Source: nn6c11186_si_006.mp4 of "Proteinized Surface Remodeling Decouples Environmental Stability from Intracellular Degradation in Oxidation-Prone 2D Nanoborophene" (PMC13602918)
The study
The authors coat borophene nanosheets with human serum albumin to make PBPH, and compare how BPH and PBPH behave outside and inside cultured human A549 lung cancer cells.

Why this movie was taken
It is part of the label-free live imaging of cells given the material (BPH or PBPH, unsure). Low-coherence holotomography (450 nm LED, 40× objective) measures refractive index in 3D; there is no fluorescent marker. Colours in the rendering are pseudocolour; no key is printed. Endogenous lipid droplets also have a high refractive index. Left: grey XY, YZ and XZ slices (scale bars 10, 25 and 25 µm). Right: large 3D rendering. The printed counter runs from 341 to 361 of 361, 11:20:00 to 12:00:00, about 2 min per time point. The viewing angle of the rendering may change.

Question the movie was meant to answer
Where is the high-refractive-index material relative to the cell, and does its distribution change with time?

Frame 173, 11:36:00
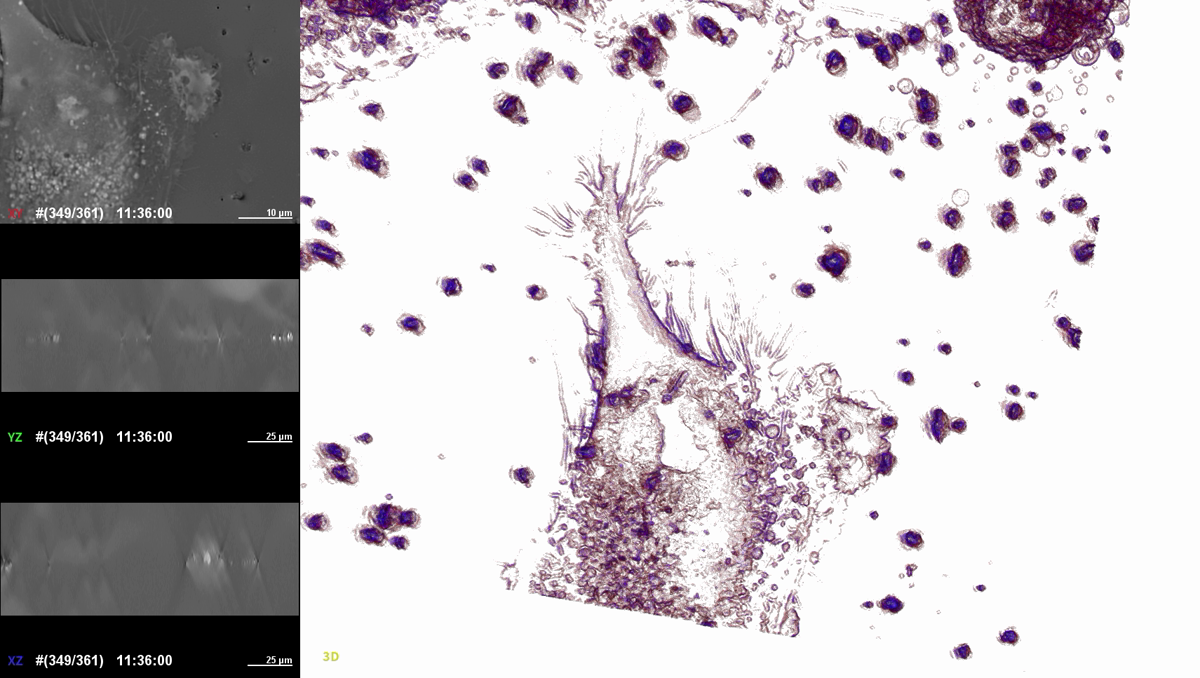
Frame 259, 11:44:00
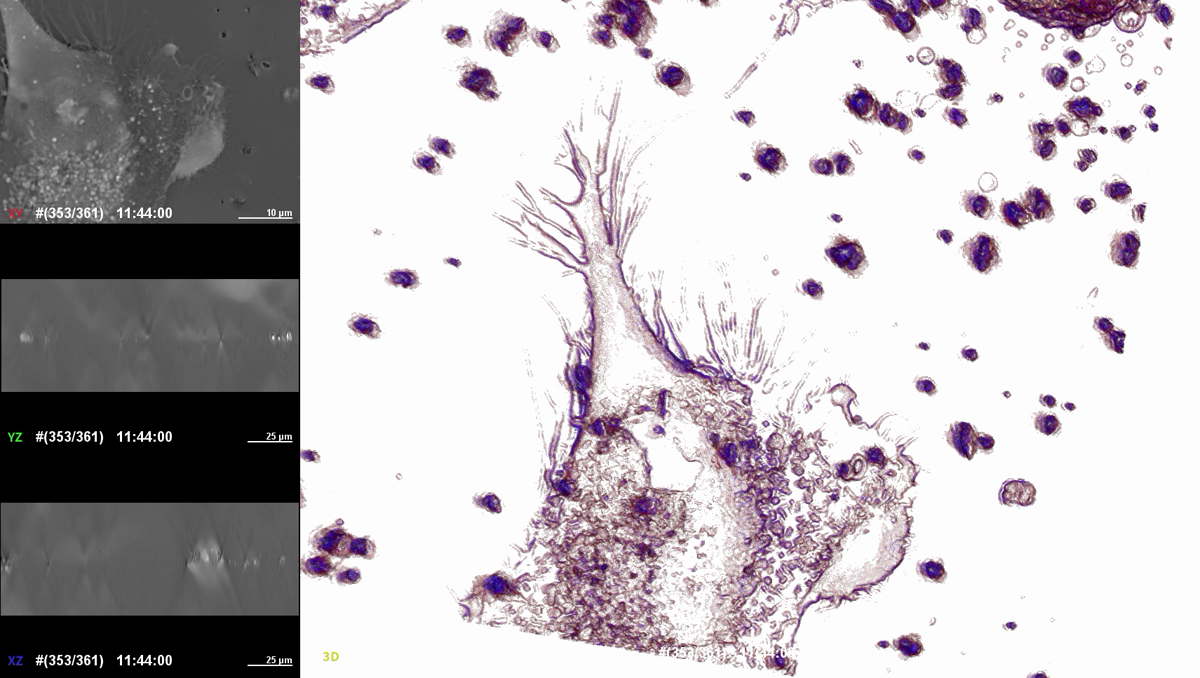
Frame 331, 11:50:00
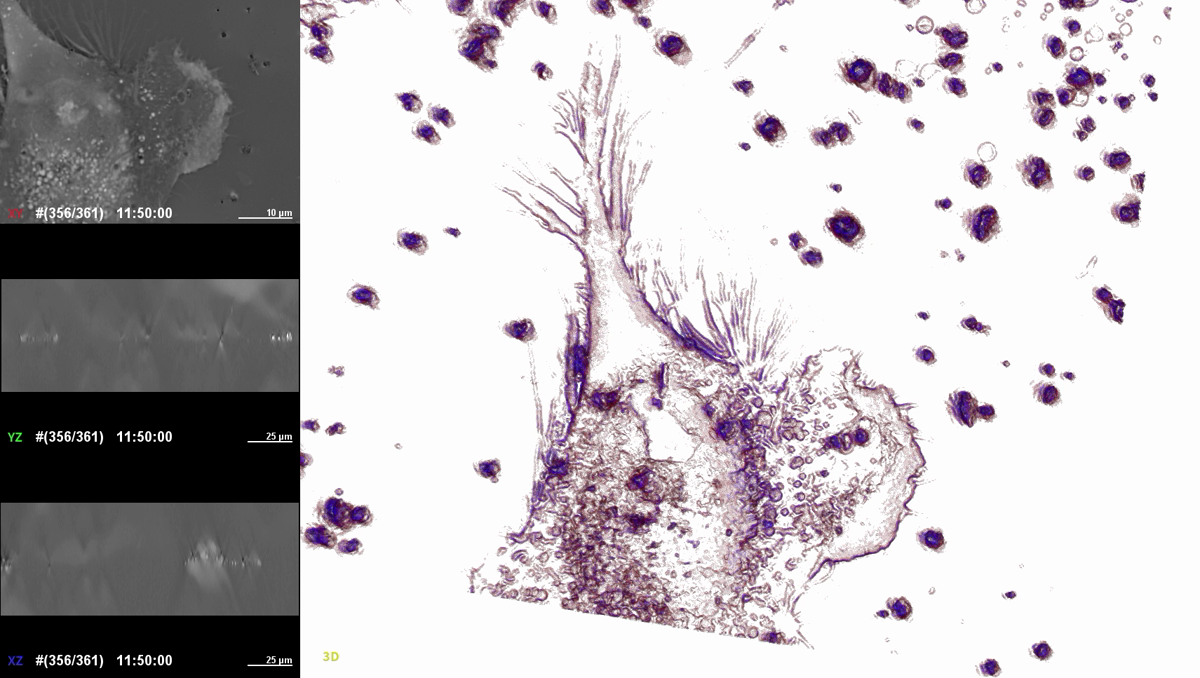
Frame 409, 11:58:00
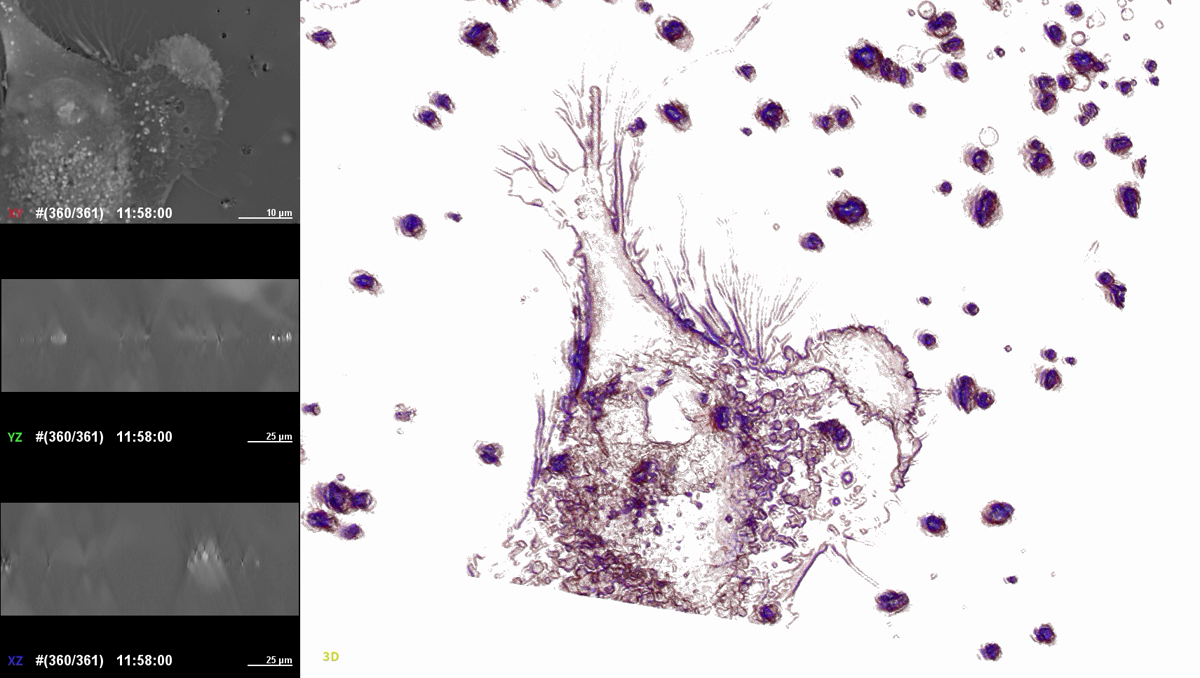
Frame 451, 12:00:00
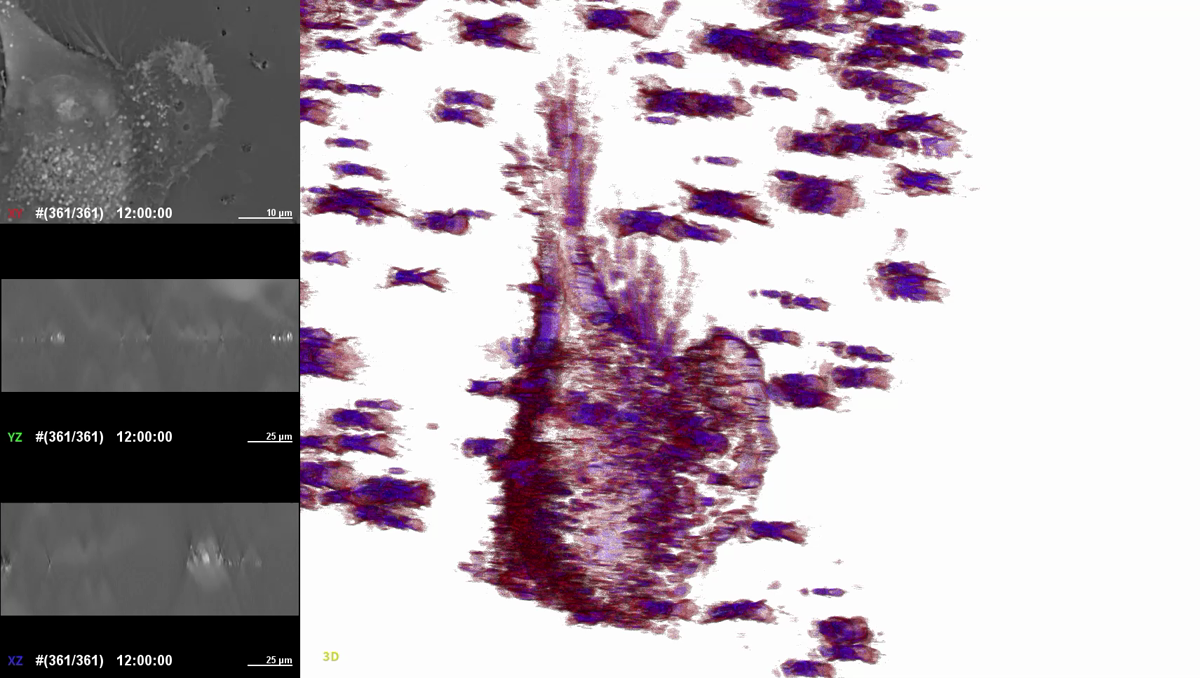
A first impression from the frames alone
Two captured bodies move rearward unevenly, with a late step as local protrusion shifts away. Seen: bodies that were free at 11:28 meet the rim by 11:32-11:36, lie within the outline by 11:44, creep inward slowly until 11:50, then the outer one moves faster toward the inner one at 11:54-11:56 while the inner one stays nearly still. They are distinguishable again at 12:00. Established: particles bound outside a lamellipodium can ride retrograde actin flow, so rearward transport does not prove uptake. Inference: uniform flow should carry neighbours alike, so the outer body's separate step suggests different attachments, different depths, or a local lamella collapse as protrusion moves to the cap. This is the movie's best candidate for material acquisition.

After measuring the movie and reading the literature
Two particle clumps swept inward under a ruffle
In one lung cancer cell, two stationary clumps of particles began moving inward when a wave-like flap at the cell edge reached them; most of the speed was early, and a distinct late jump of one clump is not established.

What could not be settled comes first: whether lamella flow explains the unequal motion. Patch matching recovered a synthetic shift but gave too few, inconsistent vectors in the lamella. A steady flow set by position alone, my first explanation, is contradicted: at about the same place the outer body moved at 0.41 µm/min and the inner one, ten minutes earlier, at 0.08. Flow changing in time, different attachments and overlap bias all remain open.

What is seen is one event in one cell. After registration to external bodies, which then stepped by at most 0.36 µm, 2 of 2 bodies were still until the ruffle rim reached them at 11:34-11:36. Each then moved about 9 µm inward in x by 12:00. This argues strongly against a cell simply spreading over fixed particles. The weak link is the inner body's 5 µm step at 11:38-11:40; it is also probably two bodies that met at 11:32.

The first reader's timing is only partly right. The fastest motion came early, 11:38-11:42. The outer body was about 1.3 times faster in 11:52-11:56 than in 11:44-11:52. A constant velocity fits within 0.27 µm, but residuals lean toward a mild late speed-up. The bodies overlap by then, so a distinct late step is neither established nor excluded. The approach began earlier, from 11:46.

Carriage by lamellipodial and lamellar motion is the best explanation (about 70%), but the mechanism is inferred. Bead transport at about 2.8 µm/min and fast and slow actin flow zones are known in other cells. What is left as new is the setting only.

The bodies are darker than medium in the index slice, unlike bright droplets, so the rendering alone does not mark high index. A medium-like ring, already present at 11:34, moved outward, then inward near the bodies. It resembles a macropinosome; sealing and contents are untested. Whether the bodies are internalised is also untested.

No tracked repeat was found in 3 movies of other fields, seen in sparse frames; si_004 has one suggestive encounter. si_008 appears to be the same cell, not a replicate. The paper's text read discusses macropinocytosis, not this event. Figures 8 and 9 were unavailable; the supplement lists no holotomography.

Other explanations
1. Different attachment or depth of A and B, the first reader's inference (about 25%, compatible with rearward transport). For: A at 0.41-0.59 µm/min while B is nearly still in x, and unequal speeds at matched x. Against: speeds compared at different times; flow may vary with time; overlap biases A after 11:54; B is probably two bodies.
2. Local lamella change as protrusion shifts upward (about 15%, also compatible). For: the bright cap moves up at 11:52-11:56, when A is about 1.3 times faster. Against: the approach began earlier; flow not measurable.
3. Measurement bias from overlap makes the late speed-up (about 40%, concerns only the late step). For: centroids merge to 0.5 µm at 11:56. Against: the 11:52-11:54 rise precedes full merger.
4. Cell spreads over fixed bodies (below 5%): contradicted by 9 µm travel against fixed external bodies.
5. Identity error at B's 11:38-11:40 link (15-20%): would remove the 2.47 µm/min step, not A's track.
6. Zoom, pan or rendering artefact as the main cause: excluded by registration.
These are not mutually exclusive, so they do not sum to one.

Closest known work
Nearest, PMC5299216 (opened): beads placed at the lamellipodial edge of Swiss 3T3 cells move rearward at 46.6 ± 23.3 nm/s (about 2.8 µm/min), as actin does; its introduction says flow slows in the lamellum. Same: rearward motion from the edge, similar first speed for one link of B. Differs: trapped coated beads, many cells, actin and myosin drugs. Left as new: only the setting, one A549 cell with borophene aggregates seen label-free.
PMC2535565 (opened): abrupt fast-to-slow flow boundary. Same: slowing away from the edge. Differs: actin and phase features; our matched-position test does not confirm a steady version.
PMC2518865 (opening only): papillomavirus carried along actin-rich protrusions; virus, filopodia.
PMC8355319 (opening only): macropinosomes form from ruffles; no particles followed in what was read.
PMC9178038 (opening only): silica macropinocytosis in alveolar epithelium; no ruffle tracks in what was read.

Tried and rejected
A single position-dependent flow, my first-draft explanation: contradicted by matched-position speeds. Patch-matching flow of the lamella: unusable, although the synthetic control worked. Constant velocity as proof against a late step: withdrawn, residuals are systematic. Registration over 11:22-11:24: failed. Depth from the rotation: axial smear. YZ/XZ panes: fixed cuts not shown to pass through the bodies. si_008 for depth: focused above the lamella.

